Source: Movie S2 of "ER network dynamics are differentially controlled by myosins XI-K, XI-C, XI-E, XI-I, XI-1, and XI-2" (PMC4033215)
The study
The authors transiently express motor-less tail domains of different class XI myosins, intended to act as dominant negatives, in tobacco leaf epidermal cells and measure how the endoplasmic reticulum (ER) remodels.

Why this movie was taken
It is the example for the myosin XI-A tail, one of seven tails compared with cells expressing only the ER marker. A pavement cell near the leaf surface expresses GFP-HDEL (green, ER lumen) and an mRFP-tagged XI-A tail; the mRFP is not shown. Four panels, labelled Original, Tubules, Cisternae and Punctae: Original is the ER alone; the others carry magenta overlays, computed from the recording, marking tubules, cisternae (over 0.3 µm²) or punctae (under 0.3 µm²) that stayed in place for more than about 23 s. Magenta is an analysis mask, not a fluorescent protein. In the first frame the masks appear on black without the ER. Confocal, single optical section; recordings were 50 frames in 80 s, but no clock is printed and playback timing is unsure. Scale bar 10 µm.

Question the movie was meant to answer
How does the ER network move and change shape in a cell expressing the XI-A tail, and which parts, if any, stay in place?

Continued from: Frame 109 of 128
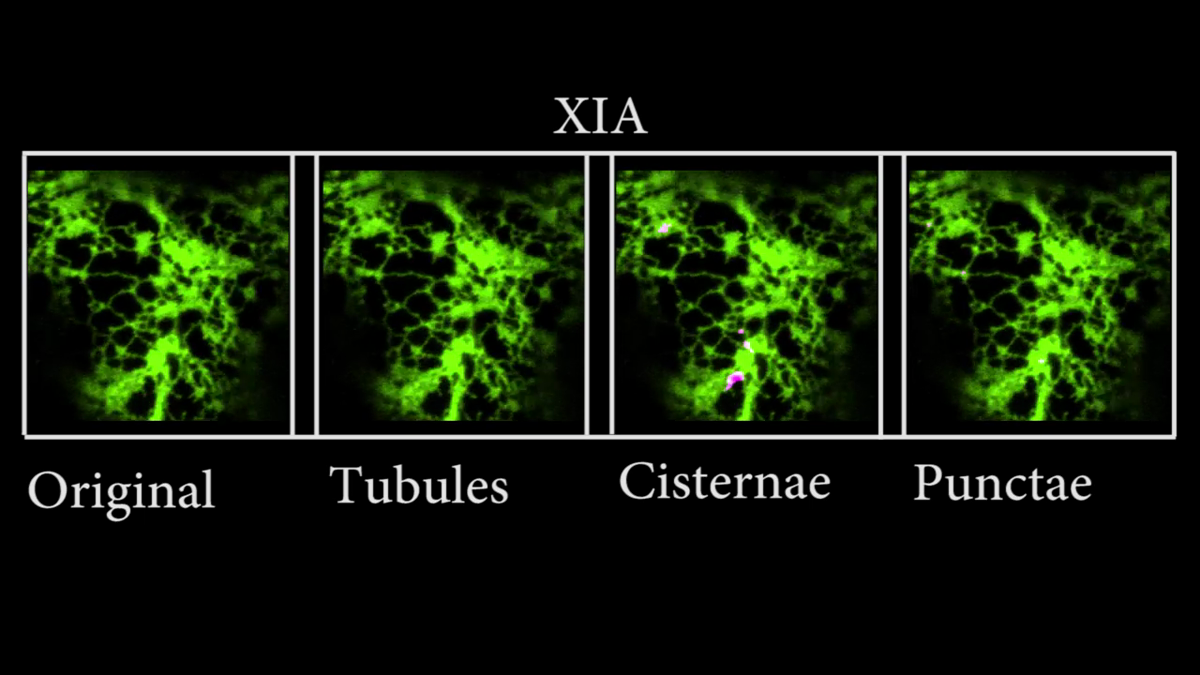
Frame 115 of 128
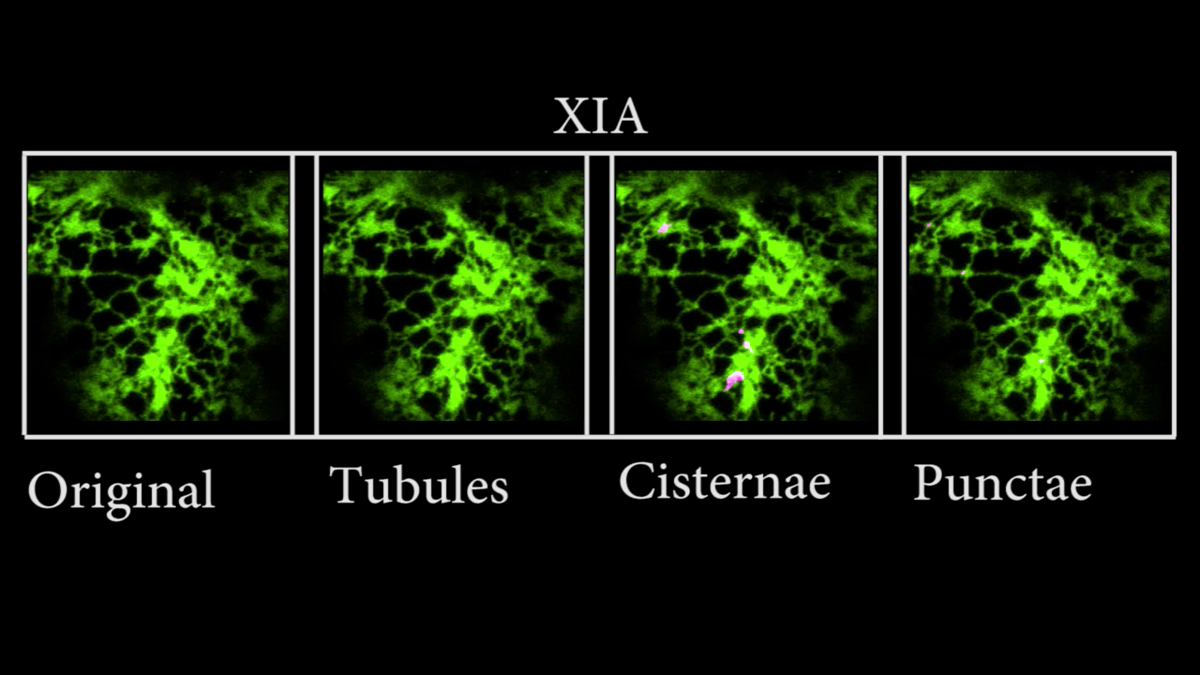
The ER redistributes sheet membrane down the upper tract. The compact sheet first opens into mesh and divides into an oblique band and an inner sheet, then a broad, perforated sheet gathers lower down as the spiky tubules on its far flank are lost. The small sheet left beside the tract is meanwhile drawn out into a thin bridge, and the mid-tract sheet widens into the tract, so it too is reshaped. Myosin pulling probably contributes, though focus drift could add to it.

The opening beside the lowest sheet's hook stays as a narrow slit for most of the interval and shrinks to a small hole only at the end. The strand below then thins at its base, so the rebuilt connection is again weakening, while ER stays at its puncta and the largest mask is only partly filled, at best about four-fifths.

Late on, streaky, aligned ER brightens at the upper periphery near the outermost puncta, suggesting streaming or deeper ER entering the section. The long tubule still meets its puncta, although its neighbouring sheet has been stretched, so anchoring remains the likeliest explanation.

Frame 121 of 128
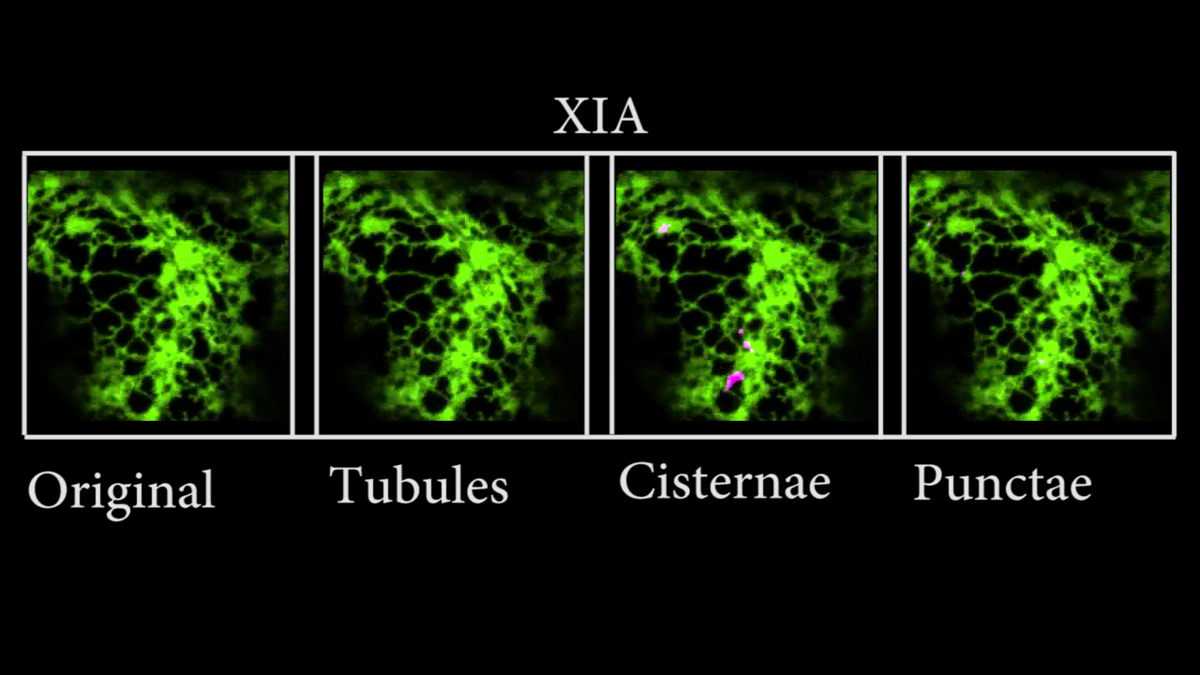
The ER loosens its lowest sheet into a net while regathering membrane higher up. The wedge first keeps its thick lower strand, then becomes star-shaped with tubules radiating from it, and finally opens into a perforated patch ringed by small, rounded polygons. The strand thins and bends around one of these, so the rebuilt connection is again giving way. The largest masked site now holds little GFP-HDEL, though ER remains at the puncta above it.

In the upper tract, the broad sheet divides; a rounded sheet briefly condenses in the middle, then spreads obliquely beneath a compact upper sheet. The widened mid-tract sheet breaks into fine mesh. Myosin pulling probably drives the redistribution, with membrane tension rounding the polygons.

The blurred ER at the upper periphery resolves into aligned strands leading toward the tract, consistent with ER along actin bundles, or with a focus shift. At the long tubule's end, the junction slips about half a micrometre toward the tract, leaving its puncta dim and at the junction's edge. The tubule itself barely moves, so the contact has some play rather than being a rigid point. A compact sheet still covers the outlying cisternal mask.

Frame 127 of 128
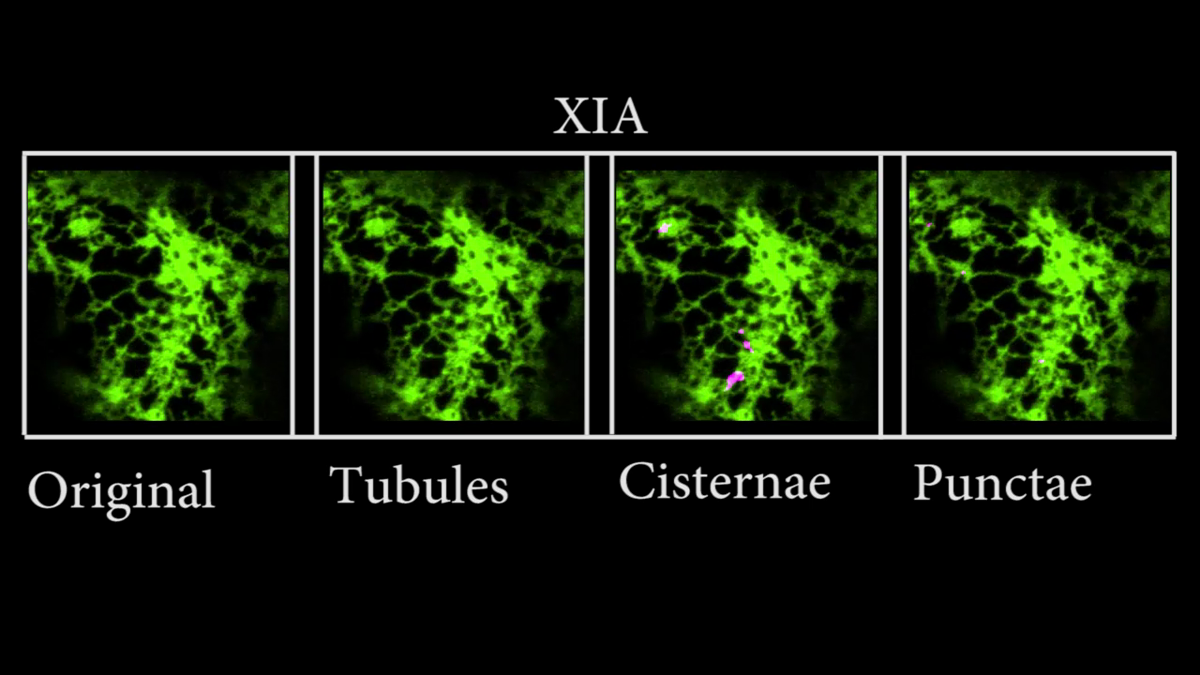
The ER draws the upper tract into one long band, then regathers it into a broad, perforated sheet. The compact sheets first stretch obliquely and join the aligned strands from the upper periphery, which then thin into sparse mesh, so membrane may have streamed into the tract along actin. The hazy ER left at that edge means a focus shift could contribute.

The loosened lowest sheet first narrows into a strand, then breaks into fine mesh. The large rounded polygon at its base shrinks as ER spreads in from its sides. The largest masked site holds little bright ER, and the smaller ones above it also dim, while ER dips and returns at the tract puncta. The compact sheet over the outlying mask rounds up in place. The outermost puncta, by contrast, loses most of its GFP-HDEL in the last two images.

The junction at the long tubule's end spreads back over its puncta, so the slip was temporary. The tubule keeps its line, the best candidate here for an anchored element. Overall, sheets and tubules keep interconverting around a few long-lived sites despite the XI-A tail; whether this is slower than normal needs the control.

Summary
The cortical ER is one continuous membrane network, which GFP-HDEL shows exchanging membrane between tubules and sheets. Frames 1–31 are one held image. After that, each recorded image is shown twice; at 50 images in 80 s, one movie frame is about 0.8 s and frames 31–127 span about 77 s. By frame 47 (13 s) the forked sheet in the thick tract is shrinking, and by 57 it has thinned into mesh. The upper tract then cycles between mesh, aligned strands and compact sheets (69–103), and ends as a broad, perforated sheet (127). The lowest sheet spreads, extends up the tract (89), nearly splits (97), rejoins (103), reconnects to a strand beneath it (109), then loosens into mesh (121–127). On the tract's left flank, a long tubule keeps its place.

In other plant cells, actin and class XI myosins drive much of this remodelling (PMC5216105). Here, native motor activity probably pulls the membrane, tension rounds the polygons, and tethers hold a few points; none of these was imaged. The image softens and brightens with time, so focus shifts could mimic some sheet changes.

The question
Largely answered for this cell. Sheets and tubules interconvert throughout: about 62% of the ER-covered area differs after 22 s, against about 65% in the study's control example and 18% in its XI-K-tail example. This XI-A cell therefore shows no obvious slowing. Its masked cisternae total about 6.5 µm², more than the control's single small patch (below 1 µm²) but far less than the XI-K cell's roughly 85 µm². With one cell per condition and unknown tail levels, a small effect cannot be excluded.

Some parts stay. The largest cisternal site is well covered for about 56 s (31–101), then half covered (103–109) and nearly lost (121–127). The outlying site fills within 6 s and stays covered to the end. ER never leaves the tract puncta; the other two dim at times, and the outermost is nearly lost at the end. No tubule is masked, yet about 4 µm of the long tubule stays within roughly 0.3 µm throughout, so the masks probably miss thin, dim tubules.

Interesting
1. The long tubule holds its line for 77 s while the sheet at its end shrinks and the junction there slips about 0.5 µm and returns (119–127). An ER–plasma membrane contact with some play could do this. Sure of the persistence, less of its cause. Test: co-image VAP27 and NET3C, which meet at such contacts (PMC6355705), depolymerise actin, and pull the tubule with optical tweezers.

2. The stalk below the lowest sheet nearly vanishes and is rebuilt twice along almost the same path: lost at 87 and back by 91, lost at 103 and back by 107–109. A lasting actin bundle could guide repeated membrane flow. Fairly sure of the recurrence, unsure of the mechanism. Test: image actin alongside the ER, and use photoactivatable ER membrane and luminal markers to follow flow.

3. Remodelling is uneven within the cell: after 22 s the image pattern retains a correlation of about 0.28 in the upper tract but 0.57 in the left flank. Sheet-like ER in the upper tract also roughly doubles, while the lower tract's total changes little. Local motor activity or anchoring may differ. Moderate confidence in the contrast, low in the sheet gain because focus could drift. Test: rapid z-stacks with actin and contact-site markers, mapped by region in control and tail cells.

